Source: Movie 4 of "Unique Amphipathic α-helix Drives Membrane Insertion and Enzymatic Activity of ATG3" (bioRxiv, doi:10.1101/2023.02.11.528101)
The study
ATG3 is the E2-like enzyme that attaches LC3 to a membrane lipid during autophagosome formation. It has an amphipathic helix at its N-terminus. The authors alter this helix and study ATG3 in cells and in simulations.

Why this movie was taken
It is one of a set filming different ATG3 versions in living, starved cells. Here Atg3-knockout mouse embryonic fibroblasts express the 3W mutant, in which small hydrophobic residues of the helix are replaced by bulky tryptophans, with GFP inserted in the middle of ATG3. Halo-ATG5, labelled with SaraFluor 650T, marks autophagic membranes. Three stacked panels show the same small field: red (top), green (middle) and their merge (bottom). The panels are unlabelled; red is presumably Halo-ATG5 and green ATG3(3W)-inGFP. DeltaVision widefield microscope, 60x objective; the methods state one image every 30 s. The file has 41 frames. No clock or scale bar is visible.

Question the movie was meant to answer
How is the 3W mutant distributed in the cell over time, and how does its signal relate to that of Halo-ATG5?

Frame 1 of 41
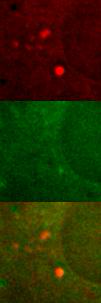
In this starved fibroblast, autophagosome formation is under way in the cytoplasm beside the nucleus, the large rounded region bordered by brighter cytoplasm. From other work, ATG5, joined to ATG12 and complexed with ATG16L1, sits on the growing phagophore and leaves around closure, so Halo-ATG5 reports assembly sites. ATG12 binds ATG3, which carries LC3 from ATG7 and transfers it to phosphatidylethanolamine. ATG3's amphipathic helix must dip into the membrane for this, probably briefly, so that ATG3 can exchange with the cytosol. Tryptophans could make the helix insert more strongly or less selectively; the movie tests where that leaves the protein. With endogenous Atg3 knocked out, the mutant is the only ATG3 present.

Taking the panels as presumed, ATG5 marks one bright, compact site near the nucleus, a second, elongated one and several faint ones, probably at different stages or depths. ATG3(3W) is mostly diffuse. It is brightest in the cytoplasm along one stretch of the nuclear edge, and the signal over the nucleus is lower than there but no lower than in the outer cytoplasm. Diffuse ATG5 is also raised along that stretch, so thicker cytoplasm could explain it. The mutant forms only a faint spot at or beside the brightest ATG5 site, and no distinct one at the elongated site. That spot could be weak recruitment or bleed-through, and one frame cannot decide. Neither signal measures LC3 lipidation.

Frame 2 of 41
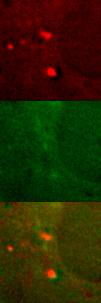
The ATG5-positive structures persist, while the whole cell or stage shifts over this interval, nominally 30 s. The nuclear edge moves by about half the width of the brightest site, and a smaller outlying ATG5 spot moves with it, so much of the brightest site's displacement, about one width in the same direction, is this shared drift. The elongated site barely moves in the field while changing orientation. Relative to the cell, it has therefore moved more than half a width toward the nucleus. Phagophores form on the ER, so ER remodelling or cytoskeletal pulling could produce this smaller independent movement. The outlying ATG5 spot looks sharper and brighter, which could mean more ATG5 or simply a move into focus.

ATG3(3W) remains mostly diffuse. A faint spot again lies beside the brightest ATG5 site, having shifted in the same direction, which favours weak association over random noise. The elongated site still lacks a clear counterpart, and another faint ATG3 spot lies a little way off, beside only very weak ATG5 signal. The mutant therefore shows no strong accumulation at ATG5 sites so far. The dark crescent beside the brightest site, which looks like a rim of ATG3 in the merge, has no matching rise in the ATG3 panel and is probably a processing effect.

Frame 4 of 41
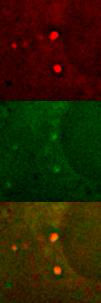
ATG3(3W) now gathers at ATG5-positive assembly sites, though most of it stays diffuse. The formerly elongated ATG5 site has become compact, and within one frame an ATG3 spot appears there and persists. The spot at the other large site sharpens, and the smaller outlying site gains a faint one. The earlier lack of a counterpart at the elongated site was therefore temporary. Bleed-through becomes less likely, since that site was bright for ATG5 without a matching ATG3 spot. The mutant is probably being recruited, through ATG12 binding, helix insertion or both, but the sharper nuclear edge suggests that better focus contributes.

The ATG5 site's rounding could be a phagophore turning or two neighbouring structures coming together. The nucleus itself now shifts back, by about half the width of a large site, and the outlying ATG5 site shifts with it, so its movement is shared cell or stage drift. The two large sites go slightly farther in the same direction, leaving only a small movement of their own. One ATG3 spot lies where ATG5 has no signal, so not every spot marks an ATG5 site.

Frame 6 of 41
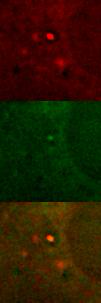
The two large ATG5 sites now diverge: one keeps its ATG3(3W), while the other loses it. At the site level with the faint ATG5 spots, a small ATG3 spot persists in every frame and follows ATG5 as it moves. The mutant is probably held there or continually replenished; these frames cannot distinguish the two.

At the other site, the ATG3 spot weakens first, while ATG5 still looks bright and compact. One frame later ATG5 becomes faint and spread out, with no distinct ATG3 spot. ATG3 leaving before ATG5 would fit a phagophore nearing completion, but the abrupt blurring fits a structure tilting or moving out of focus at least as well, and a weak spot would vanish first. The outlying ATG5 site also fades, and its faint ATG3 spot is lost.

Unequal ATG3 at similarly bright ATG5 sites further weakens bleed-through. The mutant's enrichment is thus site-dependent and sometimes brief, with most protein still diffuse.

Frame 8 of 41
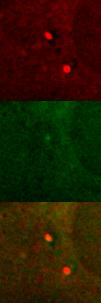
The lower large ATG5 site is still there, and it now carries ATG5 without visible ATG3(3W). ATG5 there regains a compact shape in the next frame and nearly full brightness one frame later. The site moves along the nuclear edge while the nucleus itself continues to drift, so it ends close to where it lay, relative to the nucleus, before it faded. The fading in frame 6 was therefore probably a tilt or focus excursion rather than ATG5 release at completion, although a second structure moving in is possible. No ATG3 spot returns with ATG5. The mutant may have dissociated or fallen below detection, which would mean that its retention does not simply follow ATG5 abundance; a small depth shift, or a focal offset between the two channels, could still hide so weak a spot. Such a bright ATG5 site without an ATG3 spot also makes bleed-through very unlikely.

At the upper site, ATG5 stays bright and becomes elongated, while its ATG3 spot persists but dims. This could reflect partial loss, bleaching or a small focus change. The faint outlying ATG5 sites fade, and most of the mutant remains diffuse in the cytoplasm.

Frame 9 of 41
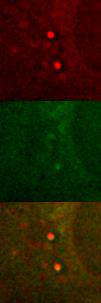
ATG3(3W) is again visible at the lower ATG5 site, while the upper site's ATG3 spot fades to a weak, blurred remnant. ATG5 remains bright and compact at both, so the mutant's local signal is varying without a matching change in ATG5, and its absence from the lower site was not a one-way exit before completion. The mutant could be rebinding through ATG12 or its helix from the large diffuse pool, which would imply that tryptophans do not lock it permanently onto these membranes. A small depth change between frames remains an alternative.

The lower site moves about one and a half widths away from the nucleus in this single interval. The upper one rounds up and hardly moves, and the nuclear edge is nearly still. The lower structure's movement is therefore its own, probably transport or ER movement, assuming it is the same structure.

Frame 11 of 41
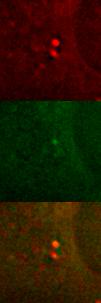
ATG3(3W) enrichment now reverses between the two ATG5 sites: its spot brightens at the upper site within one frame and strengthens further, while the lower site's spot is lost just as quickly, leaving at most a faint smudge beside it. The upper site brightens even though the diffuse GFP has fallen by about 40% since the start, probably through bleaching, so bleaching did not cause its earlier dimming. Dissociation and rebinding from the diffuse pool would fit, again arguing against permanent trapping by the tryptophans. However, the lower ATG5 structure also becomes tailed and then elongated, so tilt or opposite focus changes at different depths remain possible.

Both sites contribute to their approach. The upper one first moves nearly two of its widths toward the nucleus and the lower site, which barely moves. Then the upper one slows, and the lower site travels more than two widths toward it in a single frame. They end close together but distinct, so this is approach without visible fusion. Transport along the cytoskeleton or movement of the underlying ER could bring them together; the nuclear edge shifts far less. With displacements this large between frames, a switch of identities, or a different structure entering focus, cannot be ruled out.

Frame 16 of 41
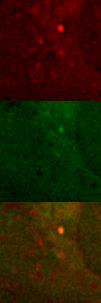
The paired ATG5 sites separate and take different courses: one stays bright and regains a sharp ATG3(3W) spot, while the other fades. They first touch, then the lower site dims before the upper one moves about three of its widths along the nuclear edge over two frames and nearly stops. That burst and pause suggest cytoskeletal transport or ER movement. Since the upper site is briefly elongated as they part, partial merging followed by a different faint structure appearing below is also possible.

When the sites touch, the ATG3 spot gives way to a blurred, weak patch around both. One frame later, with the sites still side by side, the signal gathers at the upper one. It stays blurred there while that site moves and sharpens by the end, consistent with the mutant repeatedly engaging from the diffuse pool, though focus changes could contribute.

The lower site's gradual ATG5 loss could mark release near phagophore closure. However, it dimmed and recovered earlier, and the nuclear edge is now softer, so movement out of focus remains at least as plausible.

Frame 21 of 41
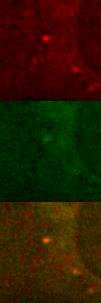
The main ATG5-positive site keeps its ATG5 while it changes course, and new ATG5 sites appear near the nucleus. The main site first moves more than a width to the nuclear edge and pauses there. It then appears about three widths away from the nucleus in one frame, if this is the same structure, before slowing while remaining elongated. The nuclear edge barely moves, so organelle transport or ER movement is more likely than whole-cell drift.

ATG3(3W) marks this site only intermittently: its spot is absent, returns sharply, is absent again during the jump, then returns and becomes blurred, while ATG5 stays bright throughout. These changes are as fast as the sampling, so dissociation and rebinding cannot be told from focus changes or movement between channel exposures.

A second site appears abruptly, with ATG5 and a faint ATG3 spot together. One frame later, a dimmer ATG5 site without a distinct ATG3 spot lies nearer the nucleus, either the same structure moved or another one. The sharper nuclear edge makes entry into focus as plausible as new assembly. Most of the mutant remains diffuse.

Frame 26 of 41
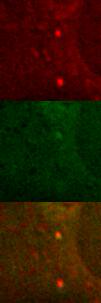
The main ATG5 site now holds a more continuous ATG3(3W) spot, weakest two frames in and then clearer as both signals drift together about two site widths toward the nucleus. The nuclear edge barely moves, so this is probably slow transport or ER movement. Shared tracking supports the mutant residing on or beside this structure for several frames, so the intermittency stressed at frame 21 is not constant. Stable retention, rapid exchange and steadier focus would all look alike here.

The site by the nuclear edge first brightens in ATG5 and ATG3 together, fitting recruitment or entry into focus. An ATG5 site with a fainter ATG3 spot then lies about three widths away, lingers and partly leaves the field. In the last frame a bright ATG5 site appears farther from the nucleus without a distinct ATG3 spot. It could be the same structure returning or another one, so ATG3 loss cannot be inferred. Most of the mutant stays diffuse.

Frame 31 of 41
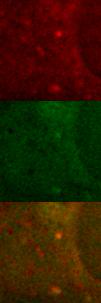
The main ATG5 site now stays nearly stationary and keeps its ATG3(3W) in every frame. The ATG3 spot is clearest midway, then weakens as ATG5 also dims, which partial release, bleaching or slight defocus could explain. This site has held ATG5 since at least frame 21, nominally five minutes. In other work, losing ATG3 makes ATG5-positive phagophores accumulate, so slow maturation is possible, but normal assembly also takes minutes.

The second ATG5 site first moves about two widths toward the main one and gains an ATG3 spot. One frame later only a faint smear remains near the nuclear edge, then a bright ATG5 site appears beyond it, moves away from the nucleus and slows. A single mobile structure briefly leaving focus would fit. ATG3 there is faint, nearly lost, then blurred but visible as ATG5 dims and broadens, so the two signals again vary separately. A fainter ATG5 site between them shows no distinct ATG3.

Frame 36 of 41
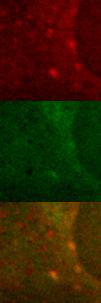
ATG3(3W) is now retained most steadily at the second ATG5 site, the one farther from the main site. It marks this site in every frame as ATG5 moves roughly a width per step, first toward the nucleus and then back away. Both signals strengthen and become compact, then weaken and broaden in the last frame. Parallel recruitment and release would fit, but so would passage through best focus. The mutant can therefore stay with an ATG5 structure for at least five frames, by stable binding or rapid exchange.

The main site first regains ATG5 and ATG3, so frame 31's dimming was not bleaching or final release. Its ATG3 spot then fades while ATG5 remains. ATG5 next disappears there and a site appears beside the nuclear edge, where it nearly stops; a clear ATG3 spot follows one frame later. This could be rapid transport or a different structure. Other, fainter ATG5 sites come and go without a distinct ATG3 spot, so enrichment remains selective against a large diffuse pool.

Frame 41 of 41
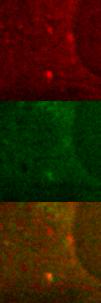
ATG3(3W) now follows the shape of the ATG5 structure farther from the nucleus as well as its position. This ATG5 site stays bright, turns from upright to nearly crosswise in one frame, turns back to a diagonal one frame later while still elongated, then becomes compact. The ATG3 signal lies along nearly the same axis at these two turning steps and is clearest at the second, so the mutant probably lies along this structure, not at a separate neighbour. A tilting phagophore would fit; so would motion during exposure or two adjoining structures, since a small ATG5 spot briefly trails it.

The nuclear-edge site drifts only about a width over four frames, and its ATG3 spot becomes slightly clearer, then eases back, consistent with modest recruitment or better focus. In the last frame ATG5 shifts more than a width along the edge, and only a weak ATG3 smudge remains slightly behind, from release or movement between channel exposures. Another ATG5 site farther from the edge never gains a distinct ATG3 spot.

Overall, the mutant is mostly diffuse, with weak, variable enrichment at some ATG5 sites, sometimes for minutes. Without an LC3 readout, this does not establish how the tryptophans alter ATG3's activity.

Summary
In this starved fibroblast, ATG5 marks a few mobile autophagosome-assembly sites beside the nucleus, while most ATG3(3W) stays diffuse. From other work, ATG5 belongs to the complex that directs LC3 lipidation on phagophores, and ATG3 transfers LC3 to the membrane lipid. Times assume 30 s per frame (nominally 20 min in all) and the presumed channel identities.

At 0 min ATG3(3W) formed only a faint spot beside the brightest ATG5 site. By 1.5 min it marked both large sites; by 2.5 min only one kept it. The nucleus itself shifted by about two site widths from 0.5 to 4 min, so part of the early movement was drift. Both sites then moved toward each other, coming together around 5 min without clear fusion, and parted by 7.5 min, one fading. The remaining bright site moved in bursts and carried ATG3 intermittently to 10 min, then more steadily to about 15 min. From 15 to 20 min a second site held ATG3 while moving and changing shape. Transport or ER movement probably carries these structures once the nucleus is steady. Their identities are uncertain across large jumps, and neither LC3 lipidation nor closure was seen.

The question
Largely answered for distribution. ATG3(3W) is mainly diffuse, highest in the cytoplasm along part of the nuclear edge, where diffuse ATG5 is also higher; over the nucleus it is weaker than there but not weaker than in the outer cytoplasm. It is enriched at many ATG5 sites: an ATG3 spot was detectable at roughly four-fifths of the brighter ATG5 spots and under half of the dimmer ones, counting the same few structures repeatedly. Frames 26–31 and 31–36 show spots persisting for several frames, and in frames 38–39 ATG3 follows one structure's axis. Enrichment tends to rise with ATG5 brightness but does not simply follow it: some bright sites lack a distinct spot (one site in frames 8 and 26, the main site in frame 19), which also argues against bleed-through. In the companion movies, ATG3 contrast over the diffuse pool at comparably bright ATG5 sites was about 0.1 or less for wild type and 0.2 for the helix-deleted form, against about 0.55 for 3W and 0.8 for 5W. The bulky helix therefore probably increases accumulation at these sites, although these are single fields with their own display scaling. Defocus and movement between channel exposures could hide weak spots, and without an LC3 readout the effect on activity or exchange remains open.

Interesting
1. ATG3(3W) differs between similarly bright ATG5 sites (frames 6 and 26). Phagophore stage, lipid packing or available ATG12 could set its retention. I am moderately sure of the difference, not its cause. Simultaneous two-colour z-stacks with an LC3 or WIPI2 marker, comparing wild-type and 3W, would test this.

2. ATG3 spots fade and return while ATG5 persists (frames 8–11 and 16–21). This could be repeated binding from the diffuse pool, but confidence is low because focus could produce it. Faster volumetric imaging would show whether the changes are real; FRAP at single sites would measure exchange, with a mutant defective in ATG12 binding separating protein from membrane contributions.

3. ATG5 sites move in bursts, pause, and approach without visible fusion (frames 9–21). Independent movement is fairly likely because the nuclear edge is nearly steady over these frames, unlike earlier; its driver is unknown. Imaging with ER and microtubule markers, plus brief nocodazole treatment, could distinguish ER movement from microtubule transport.

